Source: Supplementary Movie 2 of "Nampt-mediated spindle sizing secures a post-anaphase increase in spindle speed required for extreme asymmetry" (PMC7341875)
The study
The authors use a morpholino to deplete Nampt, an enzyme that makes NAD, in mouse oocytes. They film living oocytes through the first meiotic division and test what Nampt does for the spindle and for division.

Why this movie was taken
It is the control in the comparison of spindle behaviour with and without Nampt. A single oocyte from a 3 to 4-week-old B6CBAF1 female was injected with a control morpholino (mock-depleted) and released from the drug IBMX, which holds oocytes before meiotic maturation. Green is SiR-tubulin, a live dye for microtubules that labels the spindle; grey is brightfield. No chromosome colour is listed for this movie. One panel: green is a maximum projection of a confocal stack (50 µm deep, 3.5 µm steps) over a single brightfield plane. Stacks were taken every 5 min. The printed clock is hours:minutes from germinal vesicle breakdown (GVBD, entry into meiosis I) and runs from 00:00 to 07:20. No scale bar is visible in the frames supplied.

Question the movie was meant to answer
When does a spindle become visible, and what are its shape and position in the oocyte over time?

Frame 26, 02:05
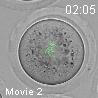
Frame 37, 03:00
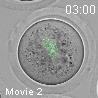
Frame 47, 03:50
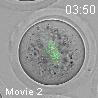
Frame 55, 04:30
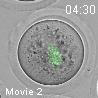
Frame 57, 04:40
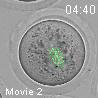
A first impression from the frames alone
The spindle first sits on the side away from its exit, then crosses the centre along an axis it already holds. Seen: the microtubule mass is near the centre at 01:25 to 01:50. By 02:15 to 03:05 it lies about a seventh of a radius to one side. From about 03:20 it slides back through the centre and on to the opposite cortex, close to the oblique line it has held since about 02:50. Established: migration is often described as going to the nearest cortex, with the pole closer to the cortex leading. Inference: spindle axis or polarity, rather than the early midpoint offset, may choose the exit side. The early excursion could be active movement or a shift in where microtubules are retained. Projection hides depth, so the true nearest cortex is unknown.

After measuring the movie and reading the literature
Spindle sits wrong side first, then crosses over
In the one control mouse egg cell that could be tested, the half-built spindle first sits about an eighth of the cell's radius away from the side where it will later leave, then slides back past the middle and out roughly along the line it already lies on.

What cannot be tested comes first. The record is one control oocyte in projection, without chromosomes. The only other movie long enough, a Nampt-depleted oocyte, did not start on the wrong side: its leading pole is nearer the cortex in every window measured. So nothing here shows what chooses the exit side.

The usual account of the first meiotic division in mouse oocytes is that the spindle travels straight along its long axis to the closest cortex, with slight off-centre assembly helping to make one pole the leader (PMC8077531). The first reader noticed that this spindle began on the other side.

The pixels bear that out for this oocyte (1 of 1 control). Against a circle fitted to the cell, the microtubule mass lies on the wrong side in 21 of 21 frames from 02:05 to 03:45 (20 of 21 in the worst setting), by 0.12 radius at 02:50-03:20. It recrosses at 03:45-03:50 and reaches 0.48 radius on the exit side. Granules show no in-plane rolling. The offset points about 144° from the exit, not directly opposite.

Following the two ends separately changes the reading of the early phase. First the exit-side end extends while the far end stays, then the far end extends. The early offset and partial return are therefore largely uneven growth. From 03:20 on both ends move equally toward the exit, which is real translation. The axis is within 10° of its final value in 44-49 of 54 frames from 02:50, with deviations up to 16-21°.

In projection the future trailing pole was nearer its cortex in all 21 early frames, which goes against a simple nearest-pole rule. But the authors date bipolar spindle formation in this oocyte to 04:05 (Fig. 2a). By then the leading pole is nearer, though by only 0.03-0.18 radius. The nearest-cortex description of the finished spindle is therefore not contradicted, and an axis, being a line, cannot choose a side by itself.

The paper calls early spindles central, plots hourly mean distances from four hours before anaphase (Fig. 2) and mean speed without direction (Fig. 4e), and Fig. 3 gives sizes. The early excursion is not described in what I examined.

The nearest work I opened models random early motion followed by symmetry breaking through formin-2 actin and mitochondria, with light-driven reversal in 5 of 7 oocytes (PMC6959240). Neither was imaged here. What remains new is one natural example of undirected assembly before directed migration. I score it as a new case of a known kind, of modest interest, until many controls are tracked in 3D from 02:00.

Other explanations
1. Growth or retention of microtubules at one end makes the early offset, with no displacement of the spindle body (about 20% as the sole cause of the early phase; raised after). For: the ends extend in turn. Against: the offset is already present at 26-29, and it cannot explain the later crossing, which is translation.
2. The axis or pole polarity at 02:50 selects the exit side (about 8%). For: 44-49 of 54 frames within 10° of the final axis. Against: an axis is a line and not a side; n = 1; no polarity marker; the axis also wanders up to 16-21°.
3. Projection, tilt or 3D roll (about 10%). For: one projection and a 50 µm stack; true nearest cortex unknown. Against: no in-plane roll in granules.
4. Tracking or drift artefact (about 2%). Against: circle-referenced, robust to threshold, colour subtraction and exit angle.

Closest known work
Nearest: PMC6959240 Duan 2020 (opened). Same: random initial spindle motion, then spontaneous symmetry breaking (model); light recruitment of FMN2 to the other pole reversed movement in 5 of 7 oocytes. Differs: the passages read do not show an unperturbed control starting on the wrong side. What is left as new: one natural example, n = 1.
PMC8077531 Crozet 2021 (opened). Same: migration straight along the long axis to the closest cortex. Differs: says imbalance first originates from slightly off-centre assembly and initial pushing, giving a nearer leading pole; here the early offset was roughly opposite.
PMC7054987 Colin 2020 (opened). Same: a centring activity persists in meiosis I. Differs: shown with oil droplets.
PMC6168559 (2018, opened): same imaging method; concerns migration after anaphase onset.
Lead from memory, not found in the searches and not read: work on initial spindle centring before migration in mouse oocytes.

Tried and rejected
The automatic polar body direction from frames 88-89 failed (-84°), so a check's 'along exit' and lead/trail labels are unreliable: its 'lead' is the future trailing pole. The tests were rerun with 53°, 56° and 61°. 56° was read by eye from the frame-89 polar body. The first Movie 3 circle fit failed and was redone. My earlier reading that the partial return was spindle movement is withdrawn: it is largely extension of one end. My earlier 'within about 10°' for the axis is replaced by counts. The granule-asymmetry test was uninformative and contaminated by the overlay. Saturation counts include the clock text. Micrometres not claimed: no scale bar in the movie.

